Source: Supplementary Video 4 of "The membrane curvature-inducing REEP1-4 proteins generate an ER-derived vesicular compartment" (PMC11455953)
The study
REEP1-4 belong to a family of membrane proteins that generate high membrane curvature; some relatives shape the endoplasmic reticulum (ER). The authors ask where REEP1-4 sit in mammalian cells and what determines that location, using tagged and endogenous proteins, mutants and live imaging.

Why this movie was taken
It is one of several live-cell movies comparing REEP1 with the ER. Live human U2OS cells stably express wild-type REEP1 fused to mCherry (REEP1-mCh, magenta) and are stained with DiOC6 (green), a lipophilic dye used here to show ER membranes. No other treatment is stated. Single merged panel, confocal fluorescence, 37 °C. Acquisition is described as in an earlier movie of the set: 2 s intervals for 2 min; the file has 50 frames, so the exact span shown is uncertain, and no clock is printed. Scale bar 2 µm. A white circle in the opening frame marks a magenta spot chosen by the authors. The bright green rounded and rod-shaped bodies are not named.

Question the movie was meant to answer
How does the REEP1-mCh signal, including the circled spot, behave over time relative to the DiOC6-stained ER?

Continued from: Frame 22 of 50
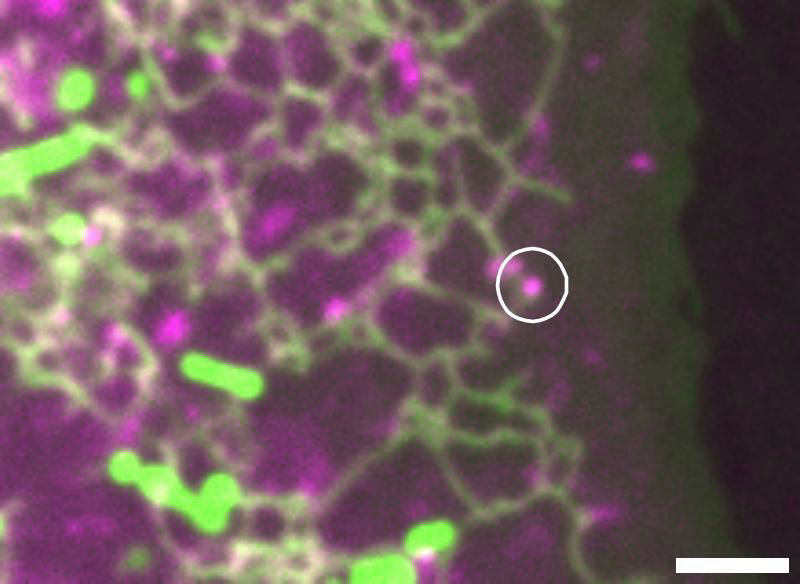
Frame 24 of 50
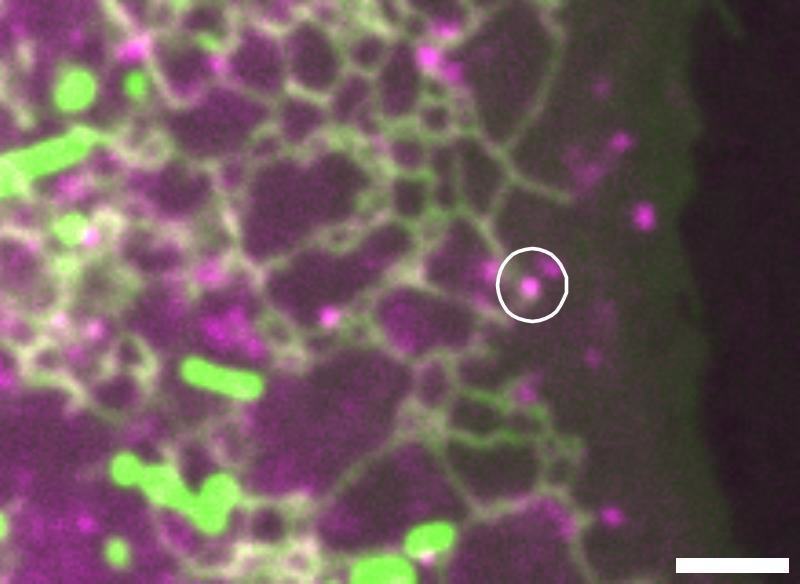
REEP1-containing membranes regroup in several places without the ER or presumed mitochondria shifting with them. In the upper interior, the two-lobed body rounds into one bright spot, then reappears as two unequal spots about 0.5 µm away beside a tubule. This pattern favours two bodies passing close together over stable fusion. The compact REEP1 body deeper in the cell gives way to two, one reaching a rod-shaped mitochondrion, before they spread into a looser cluster about 0.5 µm from it, so that approach was brief.

The one ER change is completed slowly: the tubule that had been growing across the upper-margin mesh now reaches the opposite side, dividing the mesh in two. Contact is likely, although fusion cannot be resolved.

In tubule-free cytosol, the isolated punctum is replaced by two, then by two compact spots and a haze, through arrivals or focus changes. The lower punctum compacts and shifts slightly outward, so its reach toward the ER branch did not become visible fusion.

The circled punctum remains fixed, the pair of REEP1 spots on its network side becomes one again at the tubule's end, and a fainter spot appears about 0.5 µm to its outer side. This could be a passing vesicle; because the original spot remains, it is not the circled punctum detaching. The punctum beside the round mitochondrion also persists.

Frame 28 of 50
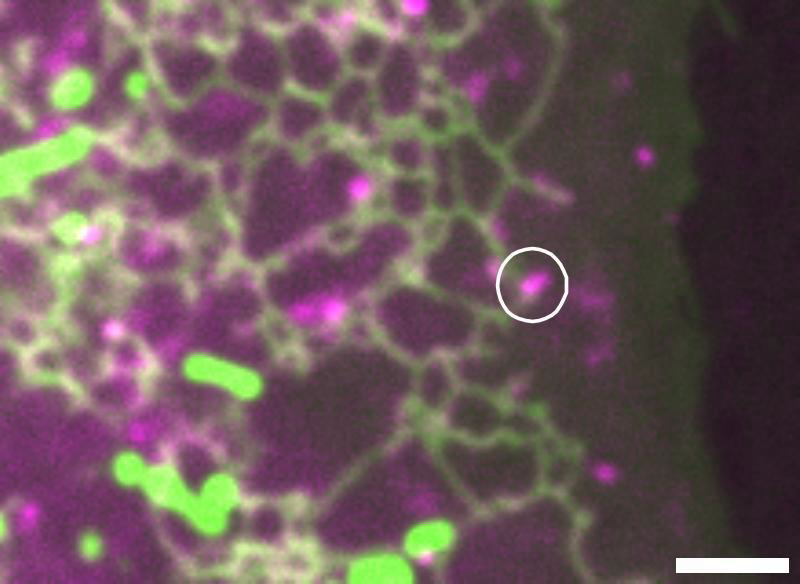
REEP1-containing membranes now come close to two restrained puncta without visibly displacing them. The circled punctum stays fixed while a neighbouring REEP1 spot hovers around it, then becomes elongated outward as that spot is lost from view. This is probably a mobile body overlapping it; fusion or the first step of a departure would look similar in one frame. The interior-mesh punctum is likewise joined by a second spot, which closes from about 0.5 µm to touching.

At the short peripheral ER tubule, a REEP1 spot reaches the tip, then REEP1 lines its outer half. A vesicle may be smeared along the tubule, or REEP1 may have entered its membrane; the merged signal cannot separate these.

By the rod-shaped mitochondrion, REEP1 gathers at one end, then clears within one frame, again a brief contact. The lower peripheral punctum drifts about 0.8 µm in small steps while the adjacent ER branch stays put, supporting movement independent of the network.

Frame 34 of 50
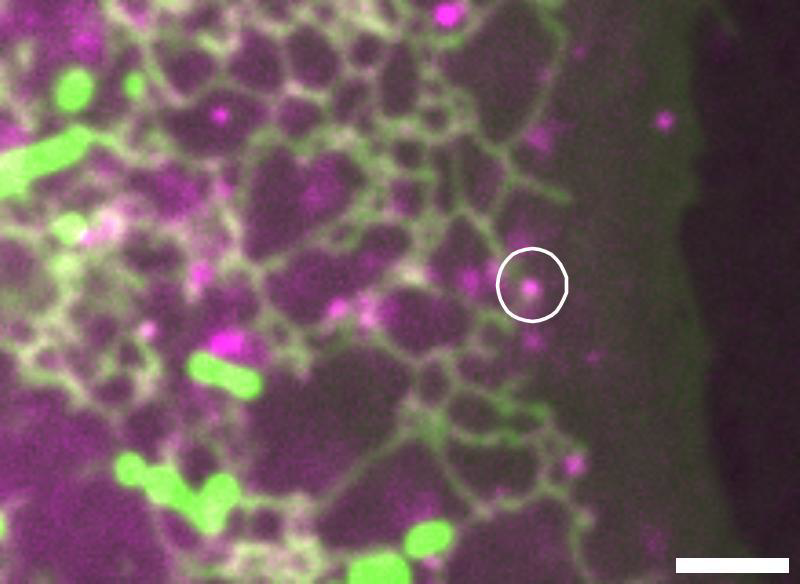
The REEP1 encounters seen earlier end without displacing the restrained puncta, which favours brief overlap over stable fusion or departure. The circled punctum becomes compact again, brightens briefly as another body probably overlaps it, then dims without moving. The interior-mesh punctum likewise loses its touching partner and stays; another REEP1 spot now lies beside it on a tubule. A new punctum in an upper mesh holds still for four frames, so restraint is not unique to these two.

At the short peripheral ER tubule, REEP1 moves beyond the tip, returns over the outer half, then clears while the dye-stained tubule remains. This supports a vesicle passing over it rather than lasting entry of REEP1 into its membrane.

The lower punctum reverses and reaches an ER branch about 0.5 µm inward, with no visible fusion. The isolated one drifts about 0.7 µm, mostly along the cell edge. By the rod-shaped mitochondrion, REEP1 touches one end for one frame; a large body later appears alongside, perhaps after a 1.8 µm run from deeper in the cell.

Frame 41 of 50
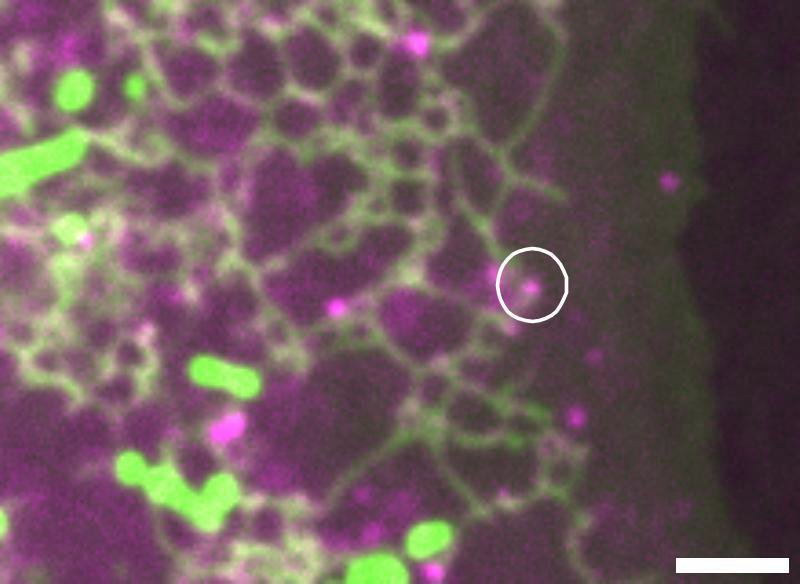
REEP1-containing membranes now divide by how long they stay put, while the ER framework remains mostly stable. The punctum that had paused in an upper mesh stays two more frames and then disappears, so its restraint was temporary or it left focus. The circled and interior-mesh puncta hold their positions, even after a REEP1 spot on the tubule beside the latter has gone; a tether is still the simplest guess. The circled punctum shows no visible departure.

The isolated peripheral punctum travels about 1.1 µm net along the cell edge, mostly in one early step and then in small ones. The lower punctum leaves the ER branch it had reached, moving about 0.5 µm in the last interval, which argues against fusion. A small ER loop there looks clearer, through remodelling or focus.

By the rod-shaped mitochondrion, the large REEP1 body persists for three frames, then is lost. REEP1 reappears on the opposite side, then at another mitochondrion and finally between the two, perhaps as one shuttling body or several.

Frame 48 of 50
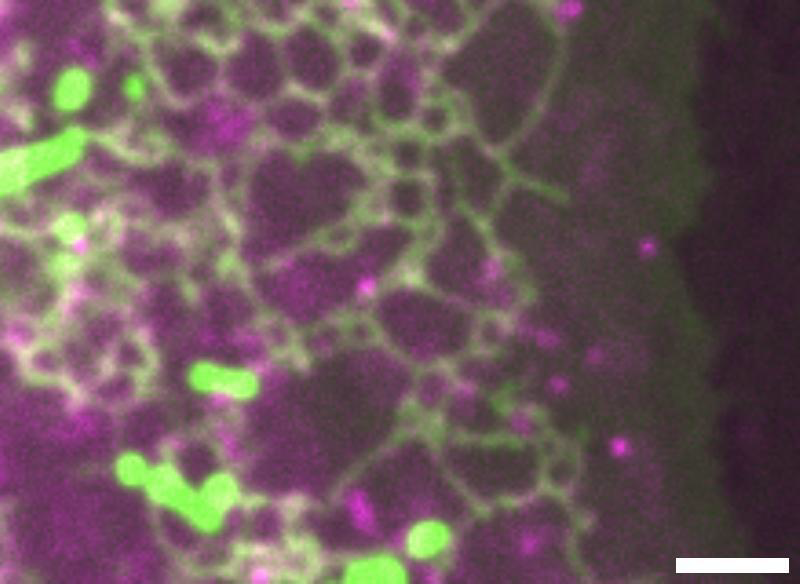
The long hold on the circled punctum gives way within one interval, while the ER at its site remains. REEP1 stays compact at its usual place through frame 44, at the outer bend of a faint dye-stained loop between two margin tubules. In frame 45 the compact spot is gone and hazy REEP1 lies about 0.6 µm toward the network; the authors' circle follows it before vanishing. The bend keeps its position and dye signal, and the loop then looks clearer. This favours REEP1 leaving a persisting tubule, in about 2 s, over being drawn inward with retracting ER. REEP1 then brightens beside the margin tubule and fades. Another REEP1 focus lies there, so overlap, fusion and loss of focus remain possible.

The interior-mesh punctum leaves its place in the same interval. It probably takes two steps of about 0.35 µm, then holds at a new spot, although a second body appears in frame 45 and could have replaced it. Both restraints were therefore long-lived but reversible.

The lower punctum moves about 1 µm outward, away from the ER. The body between the mitochondria probably runs 1.8 µm in one interval, compatible with motor transport, then becomes two-lobed and is lost. The rod-shaped mitochondrion has meanwhile shortened steadily since the start, from about 1.9 to 1.3 µm.

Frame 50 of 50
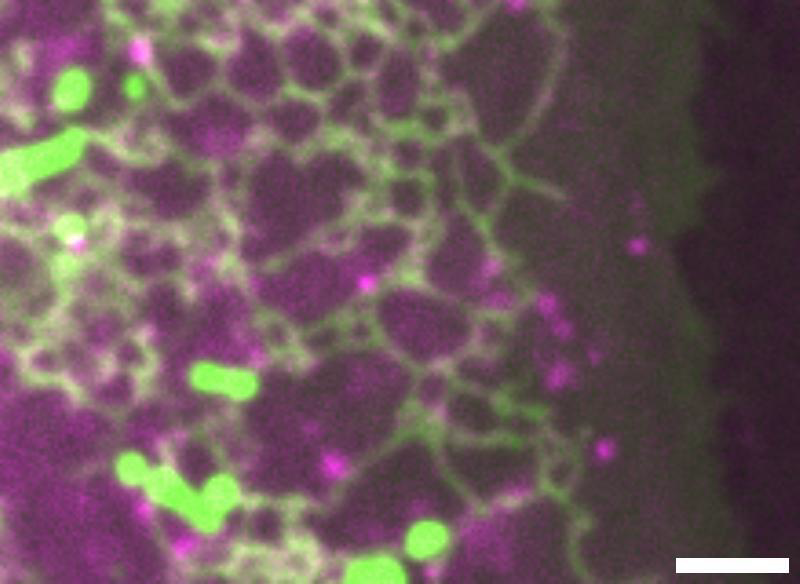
REEP1-containing membranes end the movie as they began, moving through and around an ER that stays nearly fixed. A large body in a lower mesh becomes two-lobed against the tubule bordering it, then appears compact on the far side, stepping about 0.6 µm per frame. The tubule stays intact, so this was probably a vesicle passing over or under it rather than a domain within it.

At the network margin, REEP1 stretches along the outermost tubules for one frame, then resolves into separate spots, more like several moving vesicles than lasting entry into ER membrane. None can confidently be assigned to the circled punctum, so its fate stays open.

The punctum beside the round mitochondrion and one against an interior tubule still hold, while the peripheral ones shift only 0.2–0.3 µm. Overall, some REEP1 overlaps the ER, but much is in separate mobile membranes that pause reversibly beside it; their identity, and any fusion or budding, need other evidence.

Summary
At this U2OS cell's edge, ER tubules form a network while REEP1-mCh occupies both ER-overlapping membrane and compact puncta. At the stated 2 s interval, frames 1–50 span about 98 s, though frame-derived times are uncertain. Most tubules and junctions kept their layout; one new tubule appeared in an upper-margin mesh at frame 8 (14 s) and had crossed it by about frames 24–26. Many REEP1 puncta crossed meshes, paused beside tubules or presumed mitochondria, then left, as small vesicles would. Probable steps of 0.6–1.4 µm/s (frames 3–5, 4–8 s; frame 22, about 42 s) fit microtubule motors, but tracks in crowded regions are ambiguous.

The circled punctum held to within about 0.05 µm through frame 44 (86 s), at the bend of a faint DiOC6-stained loop between two margin tubules, despite close encounters at frames 24–34 (46–66 s). By frame 45 (88 s) it was gone from the bend, with hazy REEP1 about 0.6 µm toward the network, while the loop stayed. The interior-mesh punctum, which had jiggled by about 0.1 µm, left its place in the same interval, so restraint was long-lived but reversible.

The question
Largely. REEP1-mCh overlaps DiOC6 along most tubules, peripheral ones included, although one lower peripheral branch looks relatively dye-rich. Many puncta move independently of a nearly static ER (frames 2–3, 7–12, 48–50). Tubules remain after puncta leave (9–11, 34), arguing that those were not stable ER domains.

The circled punctum behaved as an ER-associated body that separated late and fast: about 86 s at the ER bend, then loss within one 2 s interval from a tubule that remained. This agrees with the caption printed in frame 1, "quickly detaches", if that refers to the event rather than to how long it waited. However, the signal moved toward the network and blurred beside another REEP1 focus, so its fate, including fusion, overlap or defocus, is unresolved. Whether its membrane was ever continuous with the ER is also unresolved.

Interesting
1. A faint peripheral punctum keeps its place for all 50 frames, with a scatter of about 0.02 µm and no resolvable ER beside it, while neighbours move. Restraint may come from cytoskeleton or plasma membrane rather than ER, or the spot may be material stuck to the glass. Position: confident; cause: speculative. Test by tracking with actin, microtubule and plasma-membrane markers, disrupting each filament system, and checking uninfluenced glass beside the cell.

2. The new ER tubule appears about 0.5 µm long within one interval, then lengthens slowly to about 1 µm, without a compact REEP1 punctum staying at its tip (frames 8–26). A companion movie of the study is described as showing a punctum travelling with a growing tip, so such puncta may not be needed for every extension. Growth: fairly confident; absence of tip REEP1: moderate, because a dim or out-of-focus punctum could be missed. Test by scoring tip puncta and growth rates with and without REEP1–4.

3. The presumed mitochondria shorten and round steadily from the start: the rod goes from about 1.9 to 1.3 µm and becomes pinched, and an oval one from about 1.0 to 0.75 µm. Such gradual change argues against a single fission event or rotation. Illumination of other mitochondrial dyes makes mitochondria swell and round (PMC8161535), so light stress from DiOC6 is a plausible guess. Shape change: confident; cause: unknown. Test with a matrix marker, Drp1 imaging, and controls with low light or no dye, scoring whether REEP1 mobility changes too.

